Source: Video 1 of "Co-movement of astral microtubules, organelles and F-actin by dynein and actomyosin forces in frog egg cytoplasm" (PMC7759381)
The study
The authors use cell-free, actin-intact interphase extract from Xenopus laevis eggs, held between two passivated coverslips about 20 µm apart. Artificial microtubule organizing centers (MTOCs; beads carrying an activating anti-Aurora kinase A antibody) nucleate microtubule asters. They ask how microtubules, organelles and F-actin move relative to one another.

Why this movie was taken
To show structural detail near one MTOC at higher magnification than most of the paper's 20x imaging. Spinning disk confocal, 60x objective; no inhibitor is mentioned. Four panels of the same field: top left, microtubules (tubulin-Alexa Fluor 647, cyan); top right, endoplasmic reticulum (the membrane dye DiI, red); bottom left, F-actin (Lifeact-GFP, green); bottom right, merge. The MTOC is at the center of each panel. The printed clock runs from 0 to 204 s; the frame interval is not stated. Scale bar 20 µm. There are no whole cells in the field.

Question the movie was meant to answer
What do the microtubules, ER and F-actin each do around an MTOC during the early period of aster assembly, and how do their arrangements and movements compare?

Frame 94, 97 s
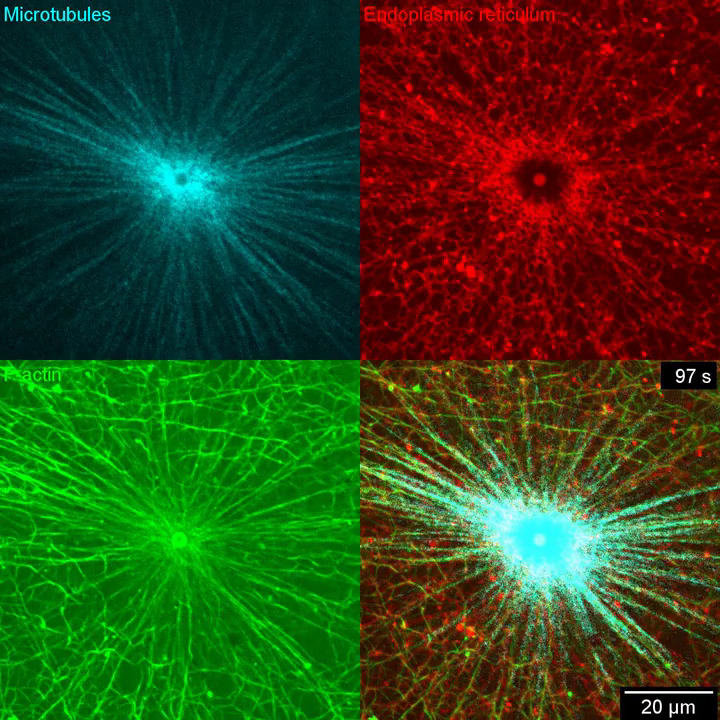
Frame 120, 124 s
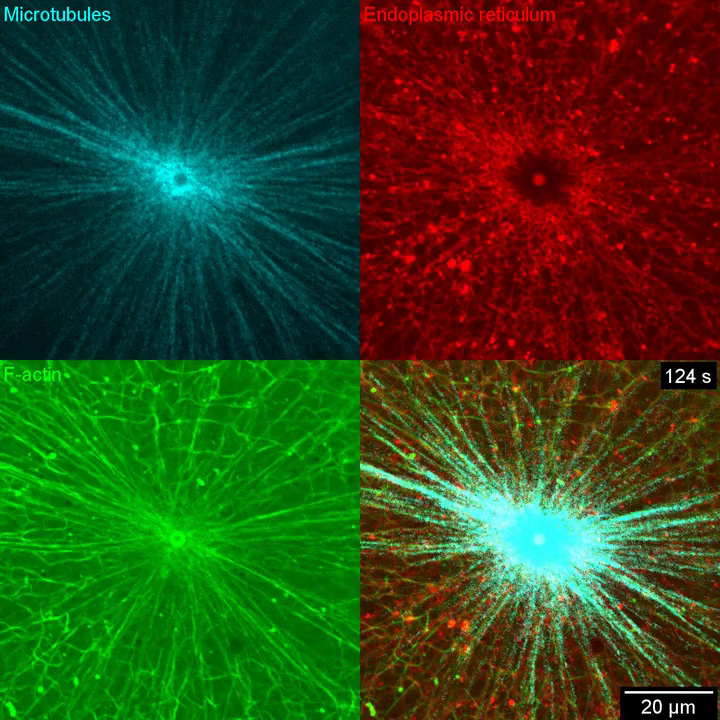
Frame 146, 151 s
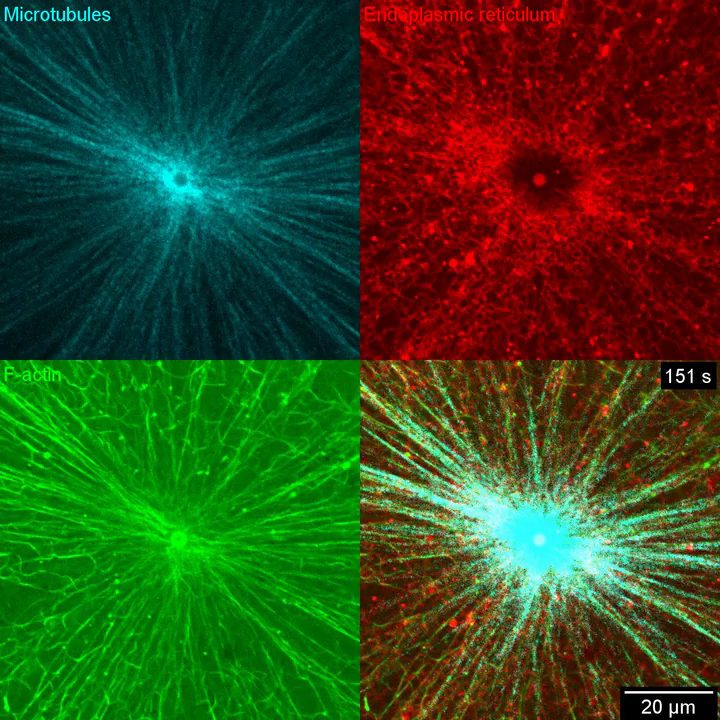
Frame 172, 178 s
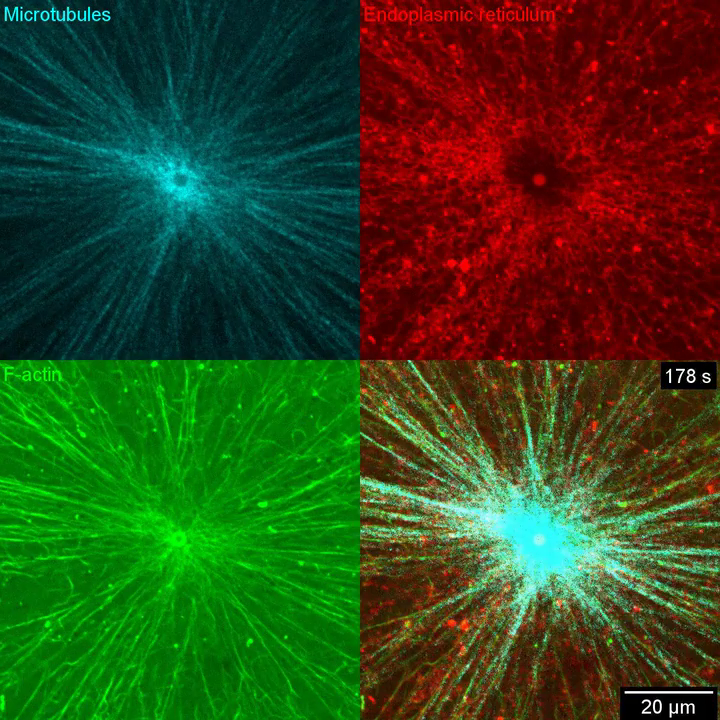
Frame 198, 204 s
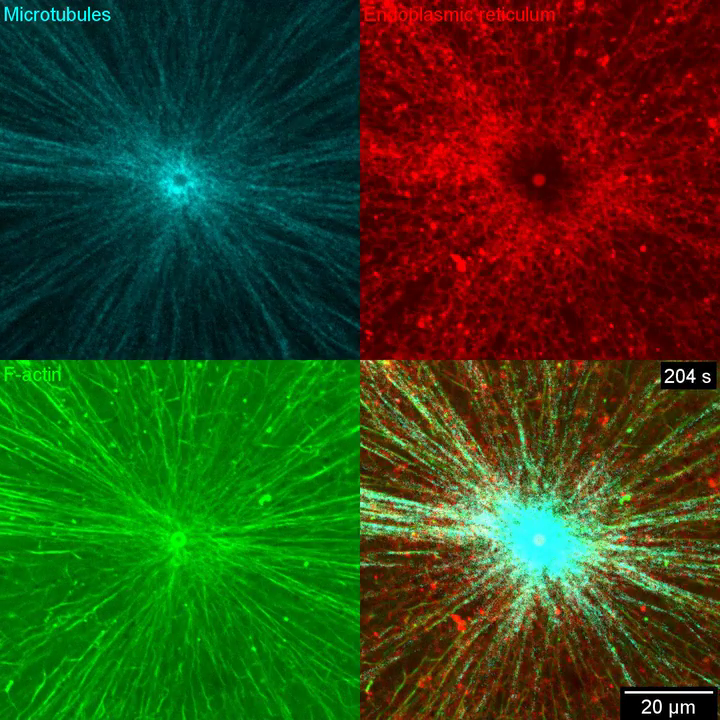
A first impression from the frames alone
The core disperses while microtubule marks slide outward, suggesting release of microtubules from the MTOC. Marks on the rays move out at about 0.05–0.07 µm/s, far below plus-end growth, and the bright core shrinks to a thin ring at the bead while rays farther out persist. Microtubules anchored by minus ends at a stationary bead could not translate outward, so some are probably detached or nucleated away from it. Nucleation away from the center is known for large egg asters, but steady sliding here would mean the radial array itself is being transported.

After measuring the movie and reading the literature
Microtubules slide outward from the aster center
In one frog egg extract aster, the microtubule pattern around a bead creeps outward at about 3 micrometers per minute, as the source paper already plots from the same experiment, while the bright center first loses ground to the rays and later dims along with them.

First, the limits. This is one aster. No minus-end marker, photoactivated mark or 60x dynein-inhibited movie is available, so release of microtubules and the motor behind the motion were not tested. Sliding was not seen in the two other movies I could measure, Videos 9 and 10, but those 20x images are dominated by static texture and cannot decide.

Within this aster the reader's slow outward motion is real. Microtubule texture moved outward in 90 of 90 windows between 5 and 33 µm from the center, with band medians of 0.054-0.061 µm/s. Reversing time flips the sign and mismatched sectors do not match; a synthetic shift is recovered. Kymographs show continuous streaks. Bead drift is too small to cause this. Crossing bundles are unlikely to give the same speed everywhere. ER and F-actin follow out to about 16 µm; farther out they lag, and some windows move inward, so it is not one rigid gel.

The source paper already has this. Figure 1-figure supplement 1B, from this experiment, marks outward sliding of tubulin speckles at 3 µm/min (0.05 µm/s) beside growth at 30 µm/min. The text says microtubules, ER and F-actin slid outward together, probably by dynein, citing earlier work. Tubulin was at near-speckle concentration, so the check the reader proposed has in large part been made. Figure 1 and Figure 3-figure supplement 1 add nothing on the core.

The core claim is half right. Core brightness relative to the rays falls in 12 of 12 sectors from about 37 to 132 s, which uniform bleaching cannot produce, but the core is still growing until about 100 s, so much of this is rays catching up. After 132 s there is no consistent change: 4 of 12 sectors fell and 5 rose by over 10%, while core and rays dim together. The late thin ring is mostly that dimming on a clipped display. Its cause was not measured.

Outward-moving lattice around a fixed bead suggests that some microtubules are not held there. But asters of short microtubules nucleated away from centrosomes are already described, and insertion at held minus ends is not excluded. A rough balance has sliding exporting about 2-7 times what the core loses, which points to continued supply, not simple emptying.

Verdict: sliding is real in this aster and published; the core change is a relative fall, then general dimming; release is an untested inference. Nothing new is demonstrated beyond a core/ray curve.

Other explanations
1) Bundle intersections or pivoting mimic motion. Against: 90/90 windows outward at similar speed, pivot allowed in matching, reversed and mismatched controls behave, and cross-channel texture correlation is low, 0.0-0.24. Probability 0.05.

2) Uniform dimming (bleaching, focus or general polymer loss) explains core loss. Against before ~130 s: core/ray ratio falls in 12/12 sectors. For after ~130 s: no consistent ratio change (4 fell, 5 rose of 12) and all radii dim. Main cause of the late shrinkage 0.75. Which kind of dimming is unknown.

3) Weaker nucleation at the bead, or simply more MTs at 15-18 µm as the aster grows. The early ratio fall includes ray brightening: until about 90 s core area still grows, so early 'dispersal' is largely rays catching up. Fits without release; contributor 0.5.

4) Subunit insertion at minus ends held on the bead pushes lattice outward. Not tested, not excluded; 0.1-0.15.

5) ER hole as evidence of outflow. Weak: it widens at less than half the sliding speed and stops, and in Video 8 dark holes also surround MTOCs with dynein inhibited plus CytoD (by eye). Exclusion by dense MTs is an alternative.

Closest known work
Nearest, opened: PMC7759381 (source). Same aster, same sliding, same speed; adds the dynein attribution. Left over here: only the per-sector count, the core/ray ratio curve and its level-off, none of which demonstrates a new mechanism.
PMC5207775, Ishihara 2016 (opened): short MTs nucleated away from centrosomes, detachment mentioned; its growth assays inhibited 'dynein mediated microtubule sliding' with p150-CC1. Its model gives no lattice transport in the passages read.
PMC10881172 (opened): dynein-driven movement of nucleators toward RanGTP aster poles, opposite direction, M-phase.
PMC13640693 (opened): actomyosin-driven composite flows in egg extract, different geometry and scale.
Not opened: Ishihara 2014 PNAS (not found in the open search; known only through citation); PMC10940162 (release of MTs from gamma-TuRC by CAMSAPs, search opening only).

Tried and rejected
Counter-evidence and failed tests, all kept: 
- Video 9 (20x, F-actin intact): apparent radial speeds mostly -0.02 to 0.02 µm/s (one window -0.062), not the 0.05 seen at 60x. Best and zero-shift correlations were nearly equal in a check, so static widefield texture dominates; frames are held about 3 times. It neither repeats nor refutes sliding, although a synthetic shift was recovered.
- Video 10 (20x, CytoD): apparent inward shifts of 0.01-0.08 µm/s, opposite in sign. Same static-texture problem plus a shrinking halo; different condition. Not explained.
- ER and actin lag or move inward in some windows beyond 16-21 µm.
- 5 of 12 sectors rose >10% in core/ray ratio late, against continued dispersal.
- ER hole widens too slowly to be a tracer of the sliding.
- Videos 9 and 10 cores are clipped.
- Video 4: MTOCs at the field edge and asters moving, not measured. Video 8: viewed; its MT panel is EB1 at 20x, so it cannot test lattice sliding with dynein inhibited.
- A first sector-count script gave no output; a check replaced it.

